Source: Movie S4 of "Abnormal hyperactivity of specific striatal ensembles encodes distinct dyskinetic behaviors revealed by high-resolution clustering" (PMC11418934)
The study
The authors use a mouse model of Parkinson's disease and L-DOPA-induced dyskinesia (dopamine fibres destroyed on one side with 6-OHDA) and combine motion sensors, video and calcium imaging to relate the activity of striatal D1 and D2 spiny projection neurons (SPNs) to movement.

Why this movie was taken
It shows D2-SPN imaging aligned with the behaviour video. The label "A2a Lesioned" means an A2a-Cre mouse with a 6-OHDA lesion; Cre restricts GCaMP6f (brighter when calcium rises) to D2-SPNs. Top panel: the freely moving mouse in a 40 x 40 cm open field, wearing a head-mounted microendoscope. Bottom panel: one-photon fluorescence, in grey, through a 1 mm GRIN lens in the dorsolateral striatum on the lesioned (right) side. The label changes from "Baseline" to "L-DOPA" (6 mg/kg; the paper's recordings were made 20-30 min after injection). Calcium was acquired at 20 frames/s; playback speed, clock and scale are not given.

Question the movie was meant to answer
How do the mouse's behaviour and the calcium activity of its D2-SPNs compare between baseline and L-DOPA?

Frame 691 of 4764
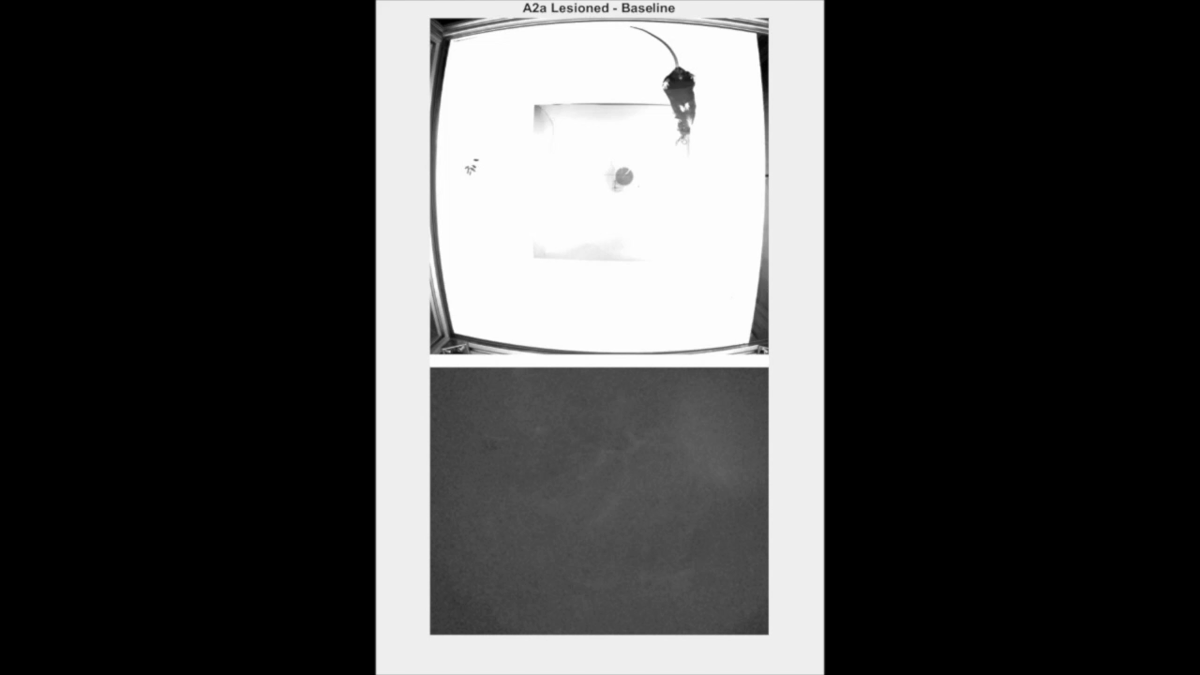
The circuit here is the striatum's indirect pathway. D2-SPNs integrate cortical and thalamic excitation and inhibit the external globus pallidus; in the classical model, their output restrains movement, whereas D1-SPNs promote it. Dopamine acting on Gi-coupled D2 receptors normally lowers D2-SPN excitability. The 6-OHDA lesion removes most of that brake in the right striatum. Earlier work reports slowed movement, turning toward the lesioned side and raised D2-SPN discharge during immobility, although the number of D2-SPNs recruited by movement can return to normal within weeks (PMC8163504). L-DOPA, converted to dopamine, should restore D2-receptor inhibition while driving sensitised D1-SPNs, often producing contralateral turning and dyskinesia. The experiment asks how D2-SPN calcium and behaviour shift together between these states.

At baseline, before L-DOPA, the mouse stands a short way out from one wall, its trunk nearly straight and its tail trailing back toward that wall, with no obvious axial twisting. The camera looks up through the floor, so paws and underside are seen and left and right are mirrored. The D2-SPN field is almost uniformly dim, with no distinct bright cell bodies, so few if any imaged neurons show a large calcium transient at this instant. That does not contradict a hyperactive pathway, since SPN transients are sparse and brief and GCaMP6f misses weak firing. The faint branching streaks are probably GCaMP-filled processes or neuropil, perhaps partly outlining vessels, which usually look dark in this kind of imaging.

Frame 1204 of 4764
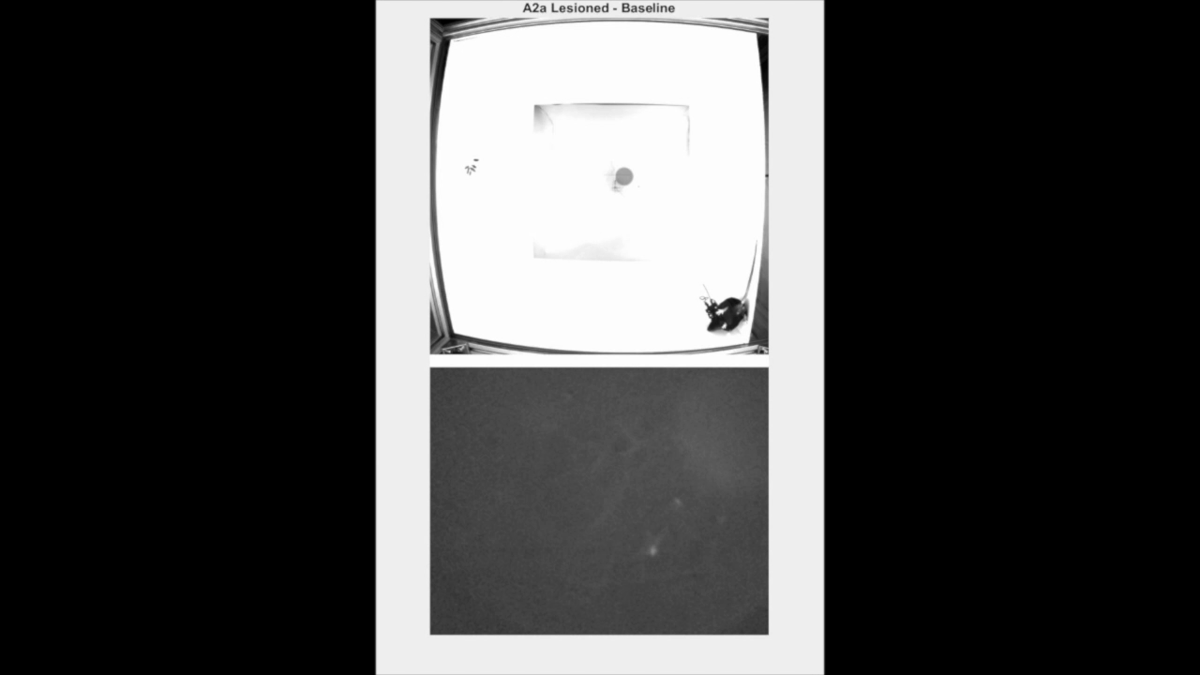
D2-SPNs on the lesioned side fire one or a few at a time while the mouse travels, pauses and then stops in a corner. One neuron beside the branching streaks brightens strongly just as the mouse sets off from its starting pause. About four sites light together as it walks to the wall, and a similar scattered group appears while it halts there. The field is then almost quiet during the walk into the corner, and single neurons take turns once the mouse has stopped, two of them lit at the end. Each transient probably reflects a burst of spikes as convergent cortical and thalamic input depolarises that neuron and admits calcium. In intact and lesioned mice such transients rise with movement (PMC8163504); here they are about as common in near-stillness as in walking, which would fit looser coupling to movement after dopamine loss, though so few cells cannot establish it.

The mouse can still walk: it follows the wall into a corner and settles with its nose along the adjoining wall. Because it is seen from beneath, this bend is a partial turn to the animal's left, away from the lesion, which the corner itself would impose. It therefore gives no sign of the turning toward the lesion expected before L-DOPA.

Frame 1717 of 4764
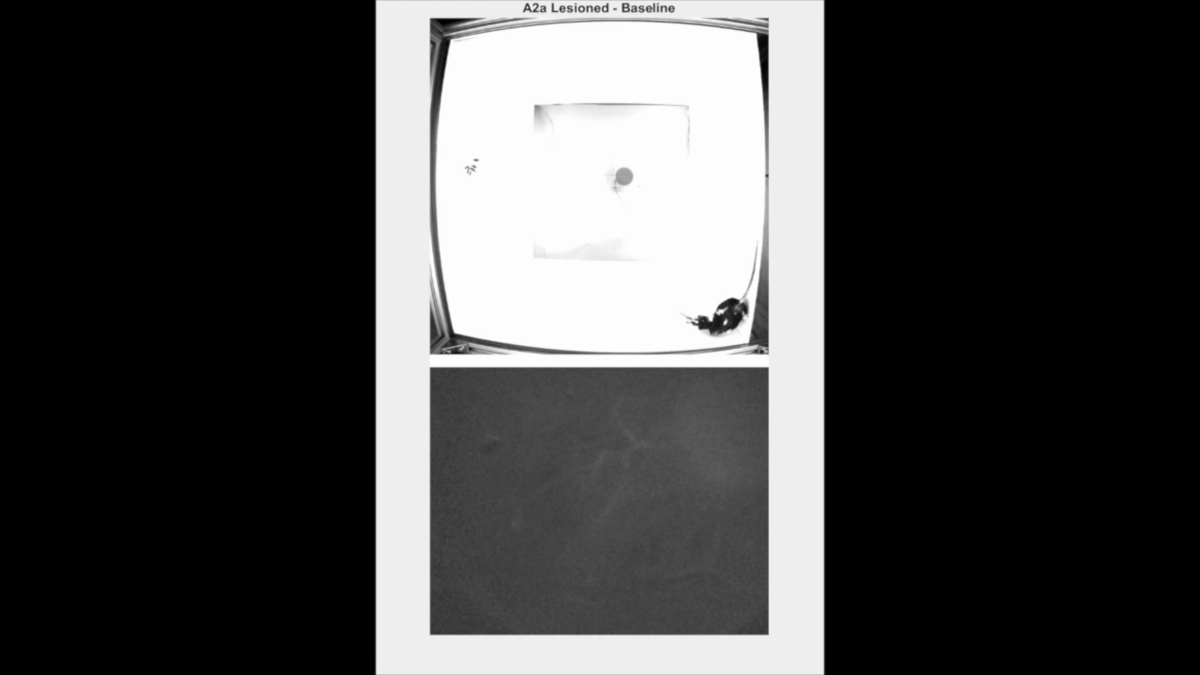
D2-SPNs keep firing while the mouse stays in its corner, so travel is not required for this activity. A different neuron becomes the brightest while the mouse is hunched into a compact ball. It dims, then brightens again more weakly as the head and forebody reach out along the wall. Another cell, already active several times, glows for longest in this extended posture, and a near neighbour gives the strongest burst of the interval, lighting its branching processes while two or three other sites glow. Such recurrence at fixed sites supports the reading that these spots are somata reactivated by shifting cortical and thalamic input, mostly singly but sometimes in small groups. By the end the field is nearly quiet, though the posture has barely changed, so activity does not simply track posture.

The hunched phase could be grooming, rearing or resting; the view does not separate them. Staying put and then holding the reach fits the slowed movement of dopamine loss, but a normal mouse may also pause in a corner. The trunk straightens along the wall and bends again only mildly, so no abnormal posture is sustained.

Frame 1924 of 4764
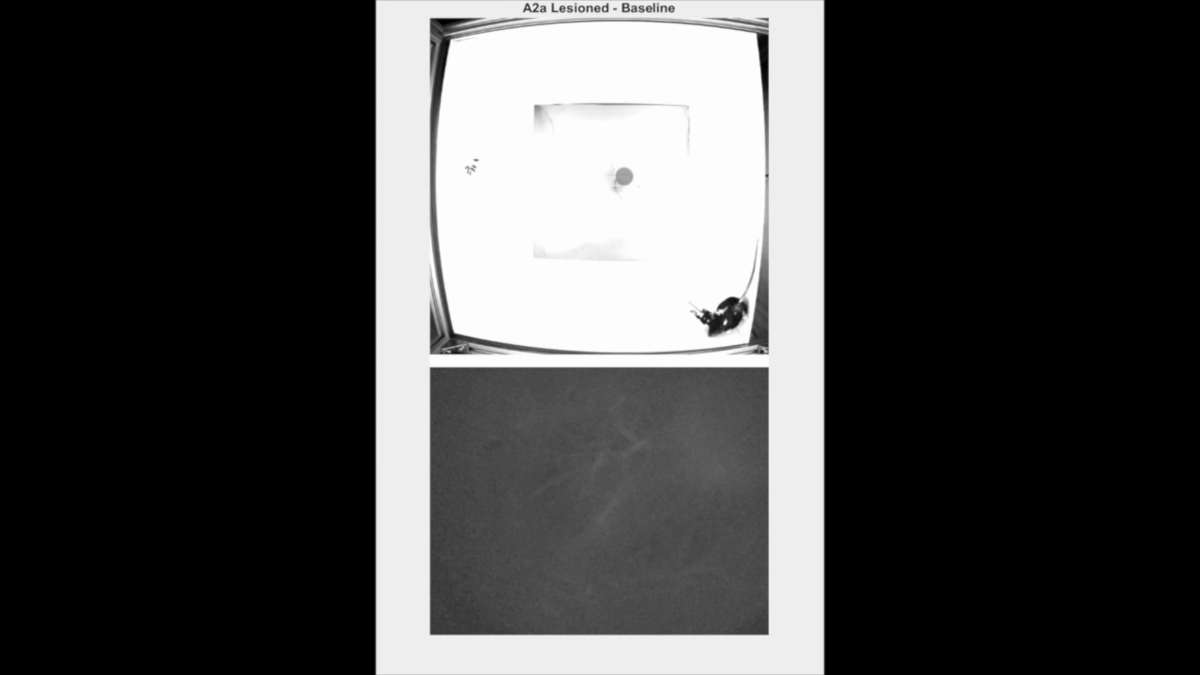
D2-SPNs still fire at scattered sites, and their timing does not follow the mouse's visible movements. One neuron near the field edge lights briefly while the reach is held, then the field is quiet as the mouse withdraws its head and gathers its body. Only once the animal has settled into a nearly fixed posture does activity return: one cell first, then two or three bright spots together along the branching streaks. A further few sites follow in turn, including a soma with a diffuse halo and another well below the streaks, and the field falls quiet again. Firing is therefore mostly sequential, with a short period of shared activity.

The halo is probably neuropil or out-of-focus cells sharing the one-photon signal, and the spots along the streaks could be parts of fewer cells and their processes. Each transient probably reflects a brief convergence of excitatory input, perhaps linked to small head or paw movements this view cannot resolve. Firing during immobility fits the loose movement coupling reported after dopamine loss, but so few cells cannot show it. The mouse remains in its corner without obvious abnormal twisting, consistent with the undrugged state.

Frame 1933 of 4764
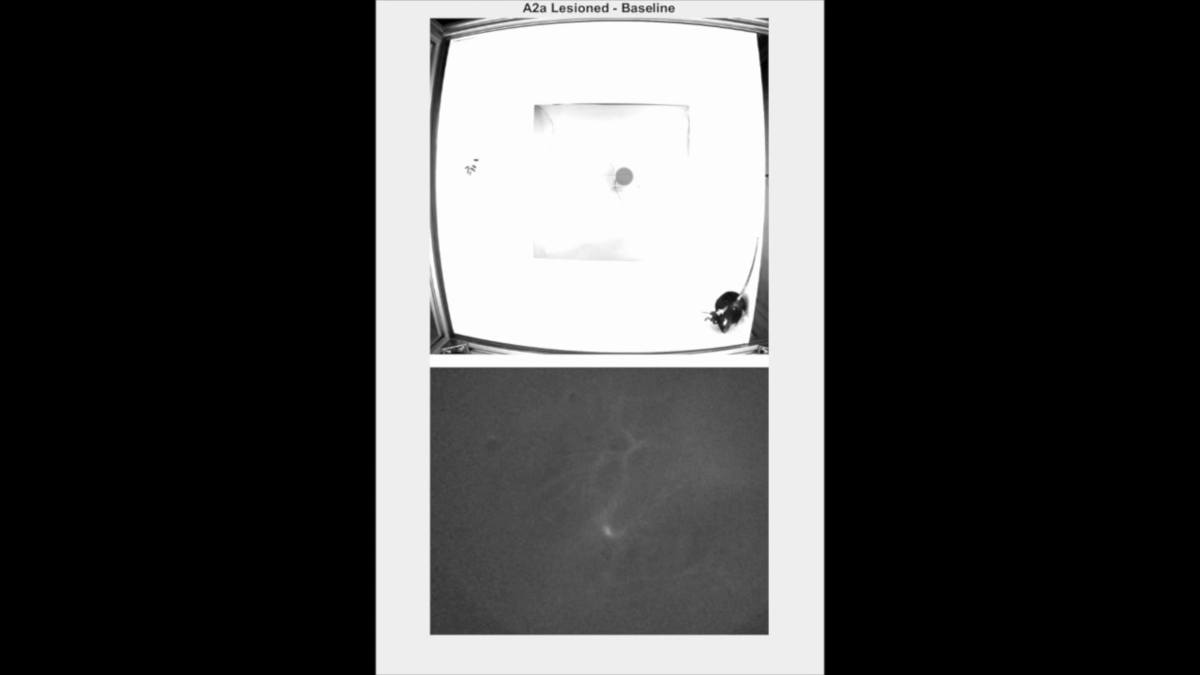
A single D2-SPN has probably just fired a burst. The field has no bright soma as the mouse starts to pull in its head and forebody, and a compact spot then appears at the lower end of the branching streaks once the body is gathered. The abrupt onset fits fast calcium entry during spiking, reported by GCaMP6f, and no other cell joins it, so the pattern stays sparse.

This event coincides with a visible movement, which softens my earlier statement that timing does not follow the mouse's movements. Cortical or thalamic input carrying posture or head-movement signals could have driven the cell, though one pairing may be chance. The streaks and small dark spots also sharpen as the head moves, so a focus shift may have brought an already active soma into view.

The mouse only shifts posture in its corner without travelling, and no obvious twisting appears, as expected before L-DOPA.

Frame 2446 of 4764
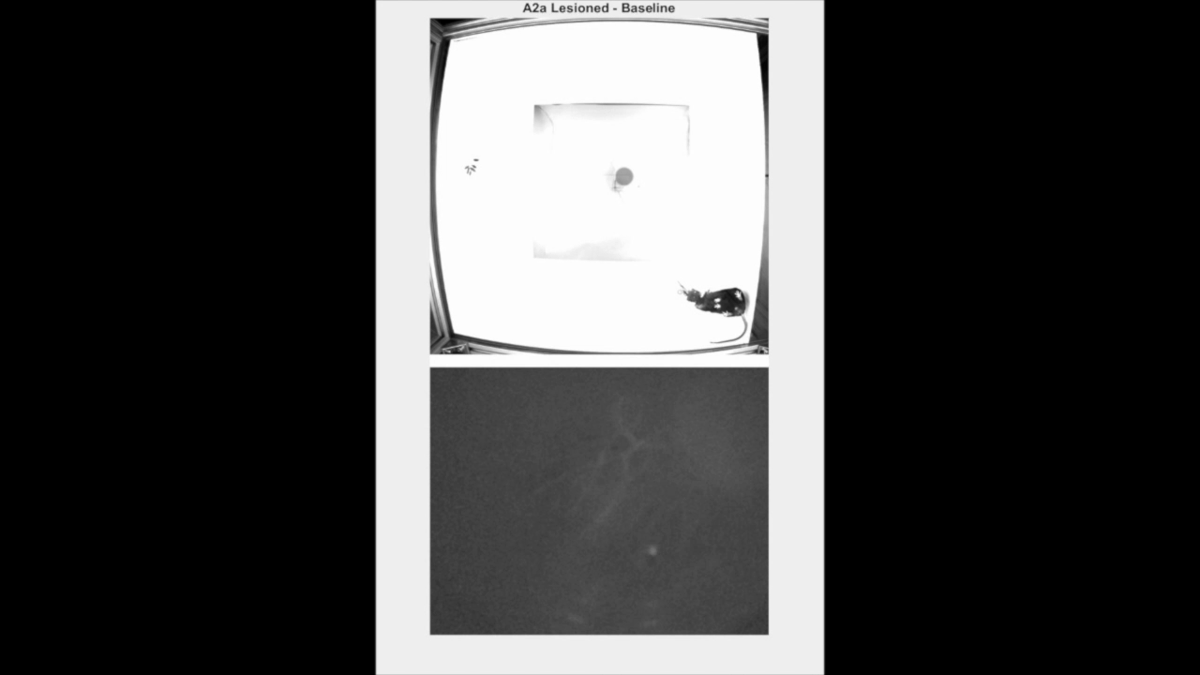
D2-SPNs enter their busiest baseline phase, with up to five sites active at once and a mean of nearly three during and just after a turn, compared with about one before. The last burst fades as the mouse tucks its head down in the corner, and the strongest transient so far then appears at two adjoining spots on the streaks while the animal is still hunched. As the mouse folds its trunk and swings its head back past its rump, at least five scattered somata glow. Seen from beneath, the turn is to the right, toward the lesioned side, and carries the mouse through roughly three quarters of a circle. In other work, activating D2-SPNs in one hemisphere causes ipsilateral turning, so this group could contribute, but it could equally be receiving movement-related cortical and thalamic input, and the corner also favours a turn.

Once the mouse faces out of the corner and barely moves, activity stays as high: two neighbouring somata become the brightest of the record, a few others join, and different cells lead in turn. The field then quiets, and a single soma lights up near a site active earlier. Shared activity therefore occurs both with turning and in near-immobility, probably from shifting excitatory input onto cells with a weakened D2 brake. The tight bend unwinds, unlike a sustained dyskinetic posture.

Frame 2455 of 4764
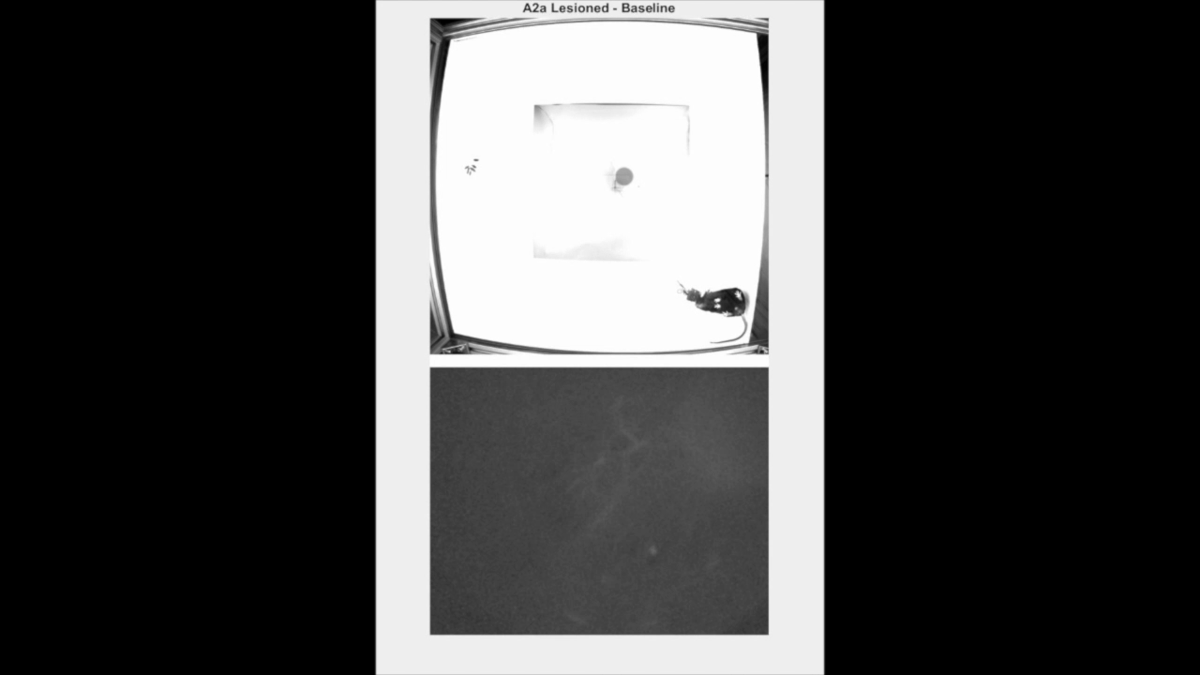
The D2-SPN that had just lit up is probably past its burst and starting to clear calcium. Its soma stays at the same site but is dimmer, while the mouse holds the same posture facing out of the corner. Once spiking slows, pumps and exchangers remove calcium and GCaMP6f releases it over a few hundred milliseconds, so a partial fade over these few frames is plausible. The branching streaks also lose some contrast, so a slight focus shift could account for part of the dimming.

No other neuron clearly takes over. A very faint patch beside the fading soma is too weak to call a transient. The shared activity seen earlier has therefore not resumed, and the population is back to sparse firing. Because the cell's signal falls without any visible movement, its time course here probably reflects the end of its own excitatory drive and the indicator's decay rather than a change in behaviour.

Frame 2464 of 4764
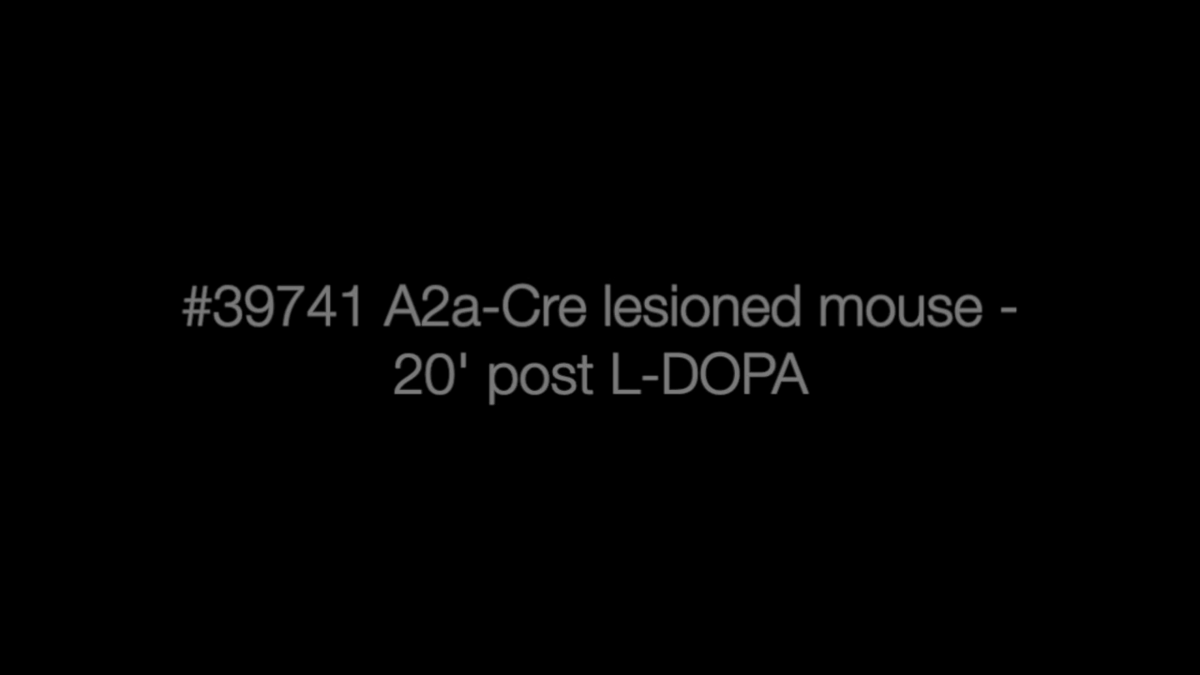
The baseline record ends here, and the system resumes at a different pharmacological state: a title card places mouse #39741 at 20 minutes after L-DOPA. Neither the D2-SPNs nor the animal is visible, so the dark screen says nothing about firing, and the last soma's decay cannot be followed further.

By this time, from other work, L-DOPA has entered the brain and been decarboxylated to dopamine. In a denervated striatum much of that dopamine is released by serotonin terminals, which lack the dopamine transporter and D2 autoreceptors that normally limit its rise. The surge should engage Gi-coupled D2 receptors, lower cAMP signalling and make D2-SPNs less responsive to cortical and thalamic input, while sensitised D1-SPNs are driven strongly.

The prediction is therefore fewer D2-SPN transients, with turning to the left, away from the lesion, and perhaps axial twisting. Because baseline firing was already sparse, a further drop may be hard to judge by eye.

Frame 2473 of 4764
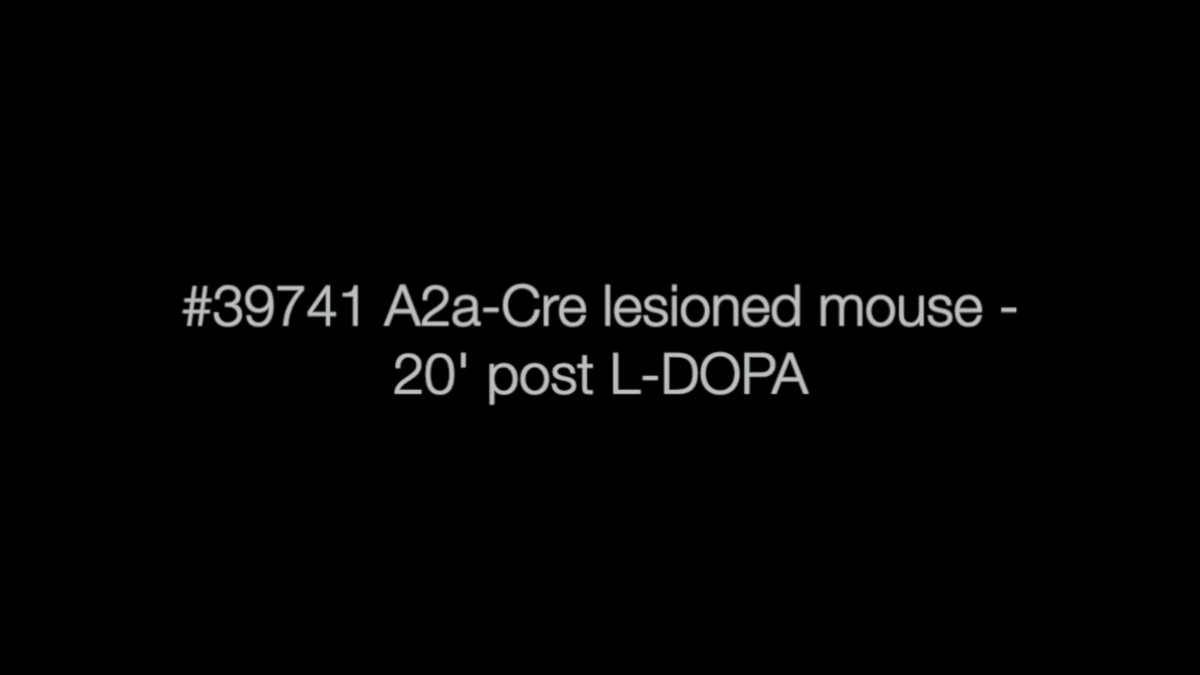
The mouse and its D2-SPNs are still out of view behind the title card, so these few frames show no change in firing or behaviour and leave the prediction for L-DOPA untested. The card only brightens as it fades in, which carries no calcium signal.

The card does matter for the comparison to come. The next recording samples the same type of circuit at a single point, 20 minutes after the drug, so the rise of dopamine and the first shift in D2-receptor signalling will not be seen. Any difference from baseline will therefore show a state already reached, not how the neurons got there. The cut also means a soma seen next cannot be assumed to be one followed earlier unless its position relative to the branching streaks matches.

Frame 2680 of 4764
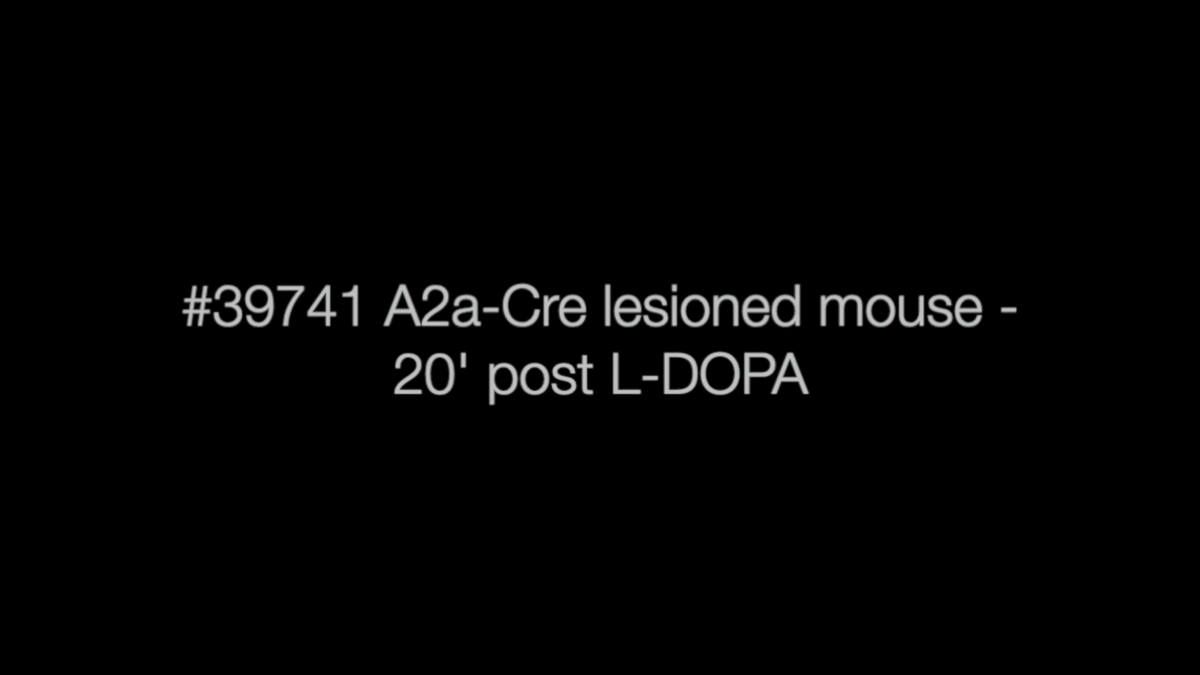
The mouse and its D2-SPNs stay hidden behind the title card, which only brightens and begins to fade, so this interval holds no evidence about firing or behaviour, and the L-DOPA prediction is still untested.

One point will matter when recording resumes. In intact mice, D2-SPNs as well as D1-SPNs become more active around movement, so an animal made more active by L-DOPA could send more cortical and thalamic excitation to its D2-SPNs while dopamine inhibits them through D2 receptors. If the somata are quiet while the mouse turns or twists, that would fit receptor inhibition overriding this drive. Quiet somata in a still mouse would say less, because the baseline field also fell silent during pauses. Continued transients during vigorous movement would suggest that the inhibition is incomplete or differs between cells.

